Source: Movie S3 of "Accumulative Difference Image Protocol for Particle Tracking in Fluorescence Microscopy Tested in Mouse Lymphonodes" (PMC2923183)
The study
The authors develop software that finds small bright objects in noisy fluorescence image series and tracks them without assuming a type of motion. They test it on lipid nanoparticles in cultured cells and on lymphocytes in lymph nodes.

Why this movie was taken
It is a test of tracking one lymphocyte near the external capsule of a lymph node. Labelled NK or T cells (which type is not stated for this movie) were injected into BALB/c mice with GFP-expressing dendritic cells about 24 h earlier; the node was removed and kept at 37°C in oxygenated solution. Two-photon volumes (10 planes, 5 µm apart) are projected to 2D. Grey levels are inverted, so fluorescent objects look dark. The green line is a computed track drawn over the images, not a fluorescent marker; dark to light green codes early to late time. There is a single panel, 264 frames, with no printed clock or scale bar. Volumes took 16–35 s each; the exact interval here is not given. The related figure states a 230 µm wide field.

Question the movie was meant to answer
How does the tracked cell move over time, does it come near other cells, and can its path be followed without ambiguity?

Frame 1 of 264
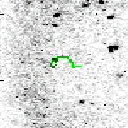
Lymphocytes transferred into a mouse about a day earlier have had time to leave the blood and settle in this lymph node, which is now explanted, warm and oxygenated. In other explanted nodes T cells crawl at about 10 ± 2 µm/min, and resting NK cells are also highly motile and touch dendritic cells only briefly (PMC5009809). Both use actin-driven amoeboid motion, T cells partly guided by fibroblastic reticular cells (PMC4865483). The movie asks which behaviour one cell near the capsule shows, and whether it meets a neighbour.

A handful of strongly fluorescent bodies lie in the tissue, about 10–15 µm long if this view is 230 µm wide, or roughly 6–8 µm if that width belongs to the wider recording it is cropped from; either is near single-cell size. Distances below assume the first, so they are upper values. Without separate labels I cannot tell lymphocytes from GFP dendritic cells; the two-lobed body could be two touching cells or one irregular dendritic cell. The diffuse signal along one side is probably autofluorescence or capsular tissue; it drops away beyond, so the node surface probably lies that way.

The computed path is already drawn: looped at its early end, then extended for about 50 µm. The overlay obscures the cell, and projection hides depth, so apparent proximity will not prove touching.

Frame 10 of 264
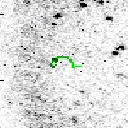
The two-lobed body, on the side of the field away from the diffuse tissue (the far side), is pulling apart into two parts, which favours two cells in contact over one irregular dendritic cell. It first stretches obliquely. By now a compact, rounded lobe is almost separate from an irregular, drawn-out partner, joined at most by a thin link. Each lobe has shifted about 9–10 µm if the field is 230 µm wide, or roughly 2–4 µm/min if each frame is one volume. That is slow for a crawling T cell, but possible for a lymphocyte leaving a partner. A dendritic cell reshaping its processes remains possible until the lobes travel independently.

The nearest other cell shifts only about 2 µm, so whole-tissue drift does not explain this movement. A cell in the lower tissue fades by mid-interval, probably leaving the imaged depth. At the start of the path, no tracked cell stands out from the overlay, so its motion still cannot be judged.

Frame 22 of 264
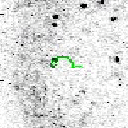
The two lobes now travel independently, which settles that they were separate cells, at least one of them actively crawling. The drawn-out partner keeps a broad front and a thin trailing end, like the uropod of a polarised lymphocyte, and leaves the field, so its later path is lost here. The other cell heads off at a steep angle to its partner, turning by roughly 40° from its own earlier course and becoming irregular, then rounded, then elongated along its new course. It covers about 12 µm, still slow at roughly 2–4 µm/min if each frame is one volume. Such shape cycling probably reflects actin-driven protrusion followed by actomyosin contraction; whether the earlier contact carried a signal is unknown.

The nearest other cell creeps 7–8 µm while the one beside it barely moves, so motility differs between cells. Elsewhere a small speck grows to cell size about 14 µm from another body, probably rising into the imaged depth. The tracked cell is still not distinguishable beneath its overlay.

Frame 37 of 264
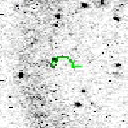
A lymphocyte-sized cell has entered the imaged layer and is crawling persistently through the patchy diffuse tissue. Only a faint smudge marks its place at first, then it appears as a compact body and covers about 20 µm in an almost straight line, roughly 3–7 µm/min if each frame is one volume. Its step is fastest midway and shorter at both ends. Nearby bodies shift only 0–4 µm, so tissue drift cannot explain this; sustained actin polarity at one front, perhaps guided by the stromal network, probably does. Its outline keeps changing, but coarse pixels limit what that says about protrusion.

Depth exchange continues. A cell in the lower tissue brightens from a faint patch, possibly the one that faded earlier, while another on the far side dims, shrinks and reappears about 10 µm along. The pair 14 µm apart drifts together without closing the gap, so no contact forms. The tracked cell remains unidentified beneath its overlay.

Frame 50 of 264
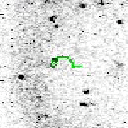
Two cells in the lower tissue are now crawling the same way, one after a slow start. The deeper-lying one in the field barely moves for half the interval, then stretches along its course and covers most of its roughly 10 µm (1–3 µm/min if each frame is one volume). Its neighbour advances about 5 µm and grows from a speck to cell size, probably by rising into the imaged depth. They remain over 20 µm apart, so shared direction suggests similar tissue guidance, or some local drift, rather than contact.

The cell that had crossed the diffuse tissue appears to have paused: it elongates, then rounds up, with a net shift of only 3–4 µm, as if a protrusion failed to hold. In the close pair, one cell moves about 10 µm and becomes hooked, while its partner stays put; a gap persists. A far-side cell fades to a smear, probably leaving the imaged layer. The tracked cell is still unidentifiable.

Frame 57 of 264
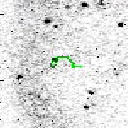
The hooked cell of the close pair is now crawling away, a sign of passing proximity rather than a stable conjugate. It travels about 10 µm at a steady pace (roughly 2–6 µm/min if each frame is one volume), straightening and then rounding up, while its partner barely moves.

The two lower-tissue cells move at different times. The deeper-lying one advances mostly early: it starts stretched, then its rear draws in toward a front that holds its place, probably by actomyosin contraction, and it nearly stops. Its neighbour first stalls and dims, then elongates and steps forward, covering about 9 µm. This asynchrony, with the hooked cell heading the opposite way, weakens the drift explanation I left open; each cell is probably cycling on its own. They stay over 20 µm apart.

The cell paused in the diffuse tissue shifts only 2–3 µm, becoming irregular with a short outward extension, perhaps a new protrusion. The tracked cell remains unidentifiable.

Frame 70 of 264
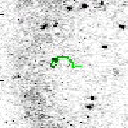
Two lower-tissue cells are converging as one changes course. The cell further from the lower edge draws in its stretched body, then elongates across its former axis and steps about 10 µm toward its neighbour (roughly 1–3 µm/min if each frame is one volume). It probably retracted one front and built another. The gap narrows from nearly 30 to about 16 µm. The neighbour meanwhile closes on a small faint body until the two merge in projection. That body has stayed at the same spot since the start, so it is more likely a separate resident object than a new protrusion; touching or overlap at different depths are both possible.

In the close pair, the mobile cell starts late, stretches obliquely and shifts about 11 µm while its partner stays put, again without a lasting conjugate.

The paused cell in the diffuse tissue fades to a smear, probably leaving the imaged depth; other cells stay bright, so general bleaching is unlikely. Another cell appears on the far side, probably rising into the volume. The tracked cell remains unidentifiable.

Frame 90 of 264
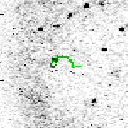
Two lower-tissue cells meet, at least in projection, but do not stay paired. One advances about 5 µm while its neighbour closes in, until their outlines touch at a corner, about 12 µm between centres. After a brief shared stay the neighbour fades while its partner stays bright. It has probably slipped out of the imaged layer, so whether they truly touched or passed at different depths is unresolved.

In the close pair, the mobile cell first nears its almost stationary partner, then backs away, elongating before rounding up. The gap opens from about 16 to 29 µm, again against a stable conjugate. Beyond that pair, another cell crawls steadily for 11 µm (1–2 µm/min if each frame is one volume), while the cell beside it barely shifts.

Several others shift 4–6 µm the same way; the diffuse tissue itself moves only about 2 µm from the start of the movie to this point, so drift can supply only part of this. The faded cell in the diffuse tissue is now lost, and the tracked cell remains unidentifiable.

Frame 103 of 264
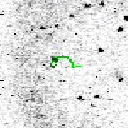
Lymphocytes keep exchanging between depths while the lower-tissue cell resumes crawling. That cell stretches along its course, becomes compact again, and ends about 9 µm further on (roughly 1–3 µm/min if each frame is one volume), consistent with protrusion followed by rear contraction. The faint small body behind it is the resident one that was there before either cell arrived, so it was not shed.

The neighbour that faded is probably the same cell that now returns: a faint patch stays near where it dimmed, drifts off to one side and condenses into a bright cell about 30 µm from its former companion. This would be a cell dipping toward the limit of the imaged depth and rising again as it crawls, though it is very weak in between. Two more cells appear on the far side, one at the field's edge and one from a persistent smudge.

In the close pair, the mobile cell steps back about 4 µm toward its partner, then nearly stops with a 25 µm gap; the partner rounds up in place. A far-side cell moves about 6–7 µm the opposite way, so shared tissue deformation cannot explain both movements. The tracked cell remains unidentifiable.

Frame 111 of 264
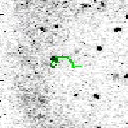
The tracked cell may be coming into view at last: a lymphocyte-sized body about 10 µm across emerges at the early end of the path, faint midway through the interval and distinct by its close. It persists in successive frames, so noise is unlikely. It has probably risen into the imaged depth, which means its earlier absence need not have been due to the overlay alone. No travel along the path is visible yet.

A far-side cell crawls about 11 µm to the field edge (roughly 2–6 µm/min if each frame is one volume). The faint smudge it seemed to arise from stays behind, so that is probably a separate, deeper object. Another far-side cell elongates and shifts about 6 µm the opposite way, against shared drift.

In the lower tissue, one cell moves about 10 µm away from its companion and shrinks, probably leaving the imaged layer; their gap opens from about 29 to 38 µm. The close pair changes shape but stays 25 µm apart.

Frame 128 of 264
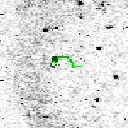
A far-side cell crawls steadily toward the diffuse tissue, about 14–15 µm (roughly 1–3 µm/min if each frame is one volume). It is flattened along its course for much of the way, briefly compacts, then stretches again, consistent with repeated actin protrusion and rear contraction. The compact cell nearest its route barely shifts, so drift does not explain this.

The deeper smudge on the far side condenses in place into a bright cell while the cell at the field edge leaves, supporting the earlier view that they were separate. It probably rose into the imaged layer.

The close pair beside the diffuse tissue draws nearer, from about 26 to 20 µm: one changes shape almost in place, then steps late toward its nearly stationary partner. They remain separate. The lower-tissue cell also waits, then moves about 6–7 µm; its companion is lost from view.

The candidate tracked cell stays at the path's early end, swaying about 4 µm toward the diffuse tissue and back with no net travel, so it is holding its place while its outline shifts. Its identity remains tentative.

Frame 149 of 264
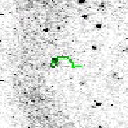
The candidate tracked cell starts to travel: its body leaves the top of the early loop soon after the interval begins, passes to the loop's inner side by mid-interval, and ends in its lower part, about 11 µm away (roughly 1–2 µm/min net if each frame is one volume). It is very faint midway, so it may be skirting the limit of the imaged depth. Because it follows the earliest part of the computed track, the identification gains weight, and the looped start looks like real wandering.

The far-side cell keeps moving toward the diffuse tissue, covering about 20 µm (2–4 µm/min). It stays stretched along its course for over half the interval, steps fastest as its outline becomes irregular, then rounds up and nearly stops, like a front extending until actomyosin contraction draws in the rear. A nearby cell moves about 8 µm the same way, mostly early. A third moves about 7 µm the opposite way, so drift cannot explain these paths; its gap to the far-side cell narrows from about 54 to 30 µm.

A bright cell further off fades to a persistent faint smear, probably sinking toward the depth limit. The lower-tissue cell waits, then steps 7–8 µm.

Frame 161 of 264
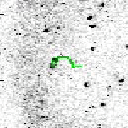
Two lymphocyte-sized cells are converging by crawling toward each other. The far-side cell nearly rests at first, then stretches obliquely and later along its course, covering about 10 µm mostly in the second half (roughly 2–5 µm/min there if each frame is one volume). The other advances about 9 µm more evenly. Their separation falls from about 30 to 16 µm, with a gap still visible. The far-side cell's late start suggests renewed front protrusion after a pause; attraction between the two is possible, but crossing paths would look the same.

Another cell enters at the field edge and moves inward about 10 µm, while the lower-tissue cell, alternately elongated and compact, creeps 8–9 µm away from the diffuse tissue. A faint patch between them brightens into a cell while shifting about 8 µm, probably rising into the imaged depth as it crawls.

The candidate tracked cell brightens and continues round the loop, from its lower inner side to its outer lower corner, about 8–10 µm. It is circling locally rather than making distance, probably because no front has yet been held for long. It has not moved along the extended path.

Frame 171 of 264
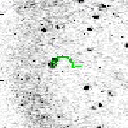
The two converging lymphocyte-sized cells pass each other and separate, so this was a near miss rather than a conjugate forming. Their separation holds at about 16 µm, then widens to about 25 µm as each keeps its course. One stretches obliquely, then along its path, and covers about 11 µm (roughly 2–4 µm/min if each frame is one volume). The other compacts, becomes irregular with a small extension, then elongates again, moving about 8 µm toward the diffuse tissue. Continued polarity in opposite directions favours crossing paths over the attraction I left open.

A third cell beyond them shifts about 5 µm, then fades abruptly. A bright far-side cell in the lower tissue fades earlier; both have probably left the imaged depth, since neighbours stay bright. A long-resident body that had slid to the field border shows again there, so it need not be a new arrival.

The candidate tracked cell stays bright and turns back along the outer side of the loop, its body projecting 2–3 µm beyond the drawn path and its centre shifting about 5 µm. It continues its local circuit, with no travel along the extended path yet.

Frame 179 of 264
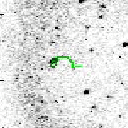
The candidate tracked cell keeps rounding the early loop. Its dark body still projects beside the lower part for the first half of the interval, then draws in, and by the end lies about 5–6 µm further up the loop's outer side. This is probably rear retraction toward a new front. It is now heading back toward where it was first seen, which fits a local circuit, and it has not entered the extended path.

The two cells that passed each other keep separating, from about 25 to 29 µm. One crawls steadily for 8–9 µm while changing outline; the other turns slightly and dims, probably nearing the limit of imaged depth.

In the lower tissue, a bright, rounded cell moves about 8 µm (roughly 2–4 µm/min if each frame is one volume), and a fainter neighbour moves about 7 µm the same way. A third nearby patch hardly shifts, so uniform drift is unlikely, but local deformation could contribute. The mobile member of the early close pair fades late, probably changing depth, while its resident partner stays.

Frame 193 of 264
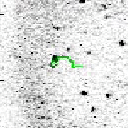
The candidate tracked cell completes its circuit and returns to the corner where it was first seen, about 10–11 µm from its last position (roughly 1–3 µm/min if each frame is one volume). It leaves the loop's outer side, dims strongly for a few frames early on, then reappears dark at the corner where the extended path begins. The dimming is probably a dip toward the depth limit, and it is a weak link in following this cell. The circuit, some 15–20 µm across, has brought it back almost to its starting point, so this is local wandering with little net gain. No persistent neighbour touches it.

The bright lower-tissue cell reverses: it creeps about 6 µm while compact, then stretches across that axis and returns, probably replacing one front with another. One neighbour brightens almost in place and another moves 4–5 µm, so shared deformation alone cannot explain the turn.

Of the two cells that passed each other, one fades from view, probably by changing depth. The other continues about 11 µm before dimming. A cell at the far edge waits, then elongates and steps toward the diffuse tissue, covering about 7 µm.

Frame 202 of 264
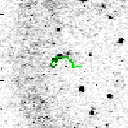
The candidate tracked cell has now left its early loop and is crawling along the extended path, as the earlier shift of its leading part anticipated. Its dark body rounds the upper corner by mid-interval, then stretches along the path, ending about 9–10 µm further on (roughly 2–4 µm/min if each frame is one volume). This match makes its identification much firmer and suggests a switch from local wandering to sustained front polarity; what triggered it is not visible.

A smaller, intermittently visible body ahead shifts about 8 µm toward the path, and the gap between them falls from about 29 to 16 µm. It may be a second cell near the depth limit; there is no contact yet, but a meeting could make the track ambiguous.

The bright lower-tissue cell stays elongated with little progress, then moves mostly late and rounds up, about 9 µm in all, probably by rear contraction. A neighbour moves about 7 µm outward, the opposite way, so shared drift cannot explain both.

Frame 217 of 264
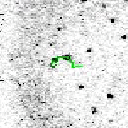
The tracked lymphocyte runs into a second body and the two become one streak, so its path is ambiguous from here. The small body had approached from its own place off the path, so it is more likely a separate cell than a protrusion of the tracked one. A thin gap divides them at the start; within a few frames they join into a streak about 19 µm long, whose rear moves forward 8–9 µm while its front nearly holds, until it is about 15 µm long. The tracked cell has probably crawled up to, over or under a slower neighbour; rear contraction would also shorten the streak, and projection cannot separate touching from overlap in depth. The centre advances about 12 µm (roughly 1–3 µm/min if each frame is one volume), mostly in the first half, and then nearly pauses.

Two far-side cells approach from about 46 to 36 µm: one moves 9 µm, mostly early, the other steps about 7 µm the opposite way midway. Between them and the tracked cell, a speck brightens and shifts 7–8 µm late, probably rising in depth. A cell beside the diffuse tissue stays put, as does one in the lower tissue, so general drift is unlikely.

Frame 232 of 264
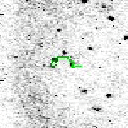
The merged streak on the track separates again into two bodies, as expected if two cells had met or overlapped. The streak first compacts at the corner, then a dark body appears off the path and a fainter one lies along its descending limb. Once apart, they move in opposite directions: one backs away about 9 µm, on the side from which the second body had come, while the other rounds the bend and covers about 15 µm (roughly 2–4 µm/min if each frame is one volume). Their gap opens from about 13 to 26 µm, which argues against a stable conjugate. Two bodies were visible before the merger, so division is unlikely.

The track follows the forward body. The simplest reading is that the newcomer retreated and the tracked cell went on, but identities could have swapped while they overlapped, so this path is not unambiguous.

In the lower tissue, one cell crawls steadily for about 9 µm and dims, and another stretches late from a compact, irregular shape, probably by protrusion. A third, and the one beside the diffuse tissue, barely move, so drift is unlikely.

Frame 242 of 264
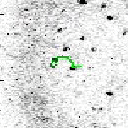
The tracked lymphocyte pauses at the bend, then turns, probably retracting one front and building another. Its body stays drawn out along the descending limb at first, bends around the corner midway, then stretches across its former axis before shortening. It shifts about 7 µm (roughly 1–3 µm/min if each frame is one volume) and sits at the start of the last leg without having moved along it.

The other body backs away a further 7 µm, changing from upright to broad and irregular. Their gap widens from about 26 to 37 µm, strengthening the case for a brief encounter or overlap, though not restoring certainty about identity.

On the far side, a faint patch brightens into a cell while moving about 9 µm, so it probably rises in depth as it crawls. One lower-tissue cell fades out; the elongated one resolves into two weak spots, one of them close to the resident faint body seen there earlier, so it was probably two bodies side by side. The cell beside the diffuse tissue stays put, against general drift.

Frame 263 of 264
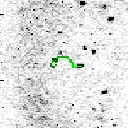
The tracked lymphocyte resumes crawling after its turn and reaches the end of the computed path, probably because the front it was rebuilding at the bend has become its stable leading edge. It changes shape there with only about 2 µm of progress until past mid-interval, then stretches along the last leg. It ends about 15 µm further on (roughly 1–3 µm/min if each frame is one volume), with most of that distance covered late.

The cell it separated from moves toward the diffuse tissue, then bends back toward the earlier path, ending about 12 µm away, and dims. The gap still widens from about 37 to 43 µm, so no conjugate re-forms.

A far-side cell crawls steadily for 18 µm toward a slower neighbour, closing from about 29 to 18 µm without contact. The bright lower-tissue cell moves 10 µm toward the diffuse tissue, mostly late. Others barely shift, against drift.

Overall, this movie shows a local circuit, then about 50 µm of stop-and-go migration; identity is weakest during the faint stretches of the circuit and uncertain through the overlap.

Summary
Transferred lymphocyte-sized cells crawl through the explanted node in steps, stretching along their course and then compacting, which probably reflects actin-driven protrusion followed by actomyosin contraction at the rear. Neighbours move at different times and in different directions. Roughly 1–4 µm/min is typical if each frame is one volume and the view is 230 µm wide. This is slower than the 10 ± 2 µm/min of T cells in other explanted nodes (PMC5009809). The view is a crop of a wider recording, so if 230 µm is the wider field, distances and speeds fall to little over half. Cells repeatedly appear and fade, probably by crossing the limits of imaged depth.

Touching cells separate in frames 1–22, and two others approach and pass in frames 149–179. A candidate for the tracked cell emerges around frames 101–111, holds its place to about 130, circles the early loop and is back at its starting corner by about 190. By frame 202 it is on the extended path. It meets or overlaps another body from about 203, separates by 232, turns at the bend by 242, and reaches the path's end by 263. No lasting conjugate was identified. The movie would span about 70–155 minutes on the same assumption; the last frame holds only the track.

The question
Partly. The tracked cell makes a local circuit some 15–20 µm across (about frames 130–193), then a stop-and-go migration (193–263) that ends roughly 50 µm away. Before about frame 101 no cell can be recognised under the overlay, and the signal nearly vanishes around frames 140–147 and 182–186.

It does come near another body, seen separately as it approaches. Their gap narrows by frame 202, they merge in projection by about 205, then separate to about 26 µm by 232 and 43 µm by 263. Contact is possible, but projection could superimpose cells at different depths.

The path is therefore not fully unambiguous: identities could have swapped during the overlap. Apart from that, the cell's positions follow the dark-to-light order of the computed track.

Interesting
1. The tracked cell switches from circling to migration (frames 193–202). It could have stabilised one front or met a guiding fibre. The switch is fairly secure, its cause unknown. Imaging F-actin or myosin reporters with labelled stroma and dendritic cells would separate these possibilities.

2. Encounters are brief (frames 10–22, 161–171, 203–232). They could be scanning contacts or chance crossings; resting NK cells elsewhere make "touch and go" contacts with dendritic cells (PMC5009809). Separation is well supported, but true touching is uncertain. Separate labels, unprojected 3D stacks and a calcium reporter would test contact and signalling; adding cognate antigen should prolong T cell–dendritic cell contacts.

3. Some bodies remain almost resident while neighbours crawl. The slow member of the early close pair and a far-side patch shift only about 9–15 µm, in a similar direction, across the movie. The diffuse tissue itself drifts about 8 µm that way, so slow drift explains much of this. They may be dendritic cells, arrested lymphocytes or autofluorescent material; their identity is a guess. Spectral separation, viability dye and a fixed tissue reference would distinguish these.

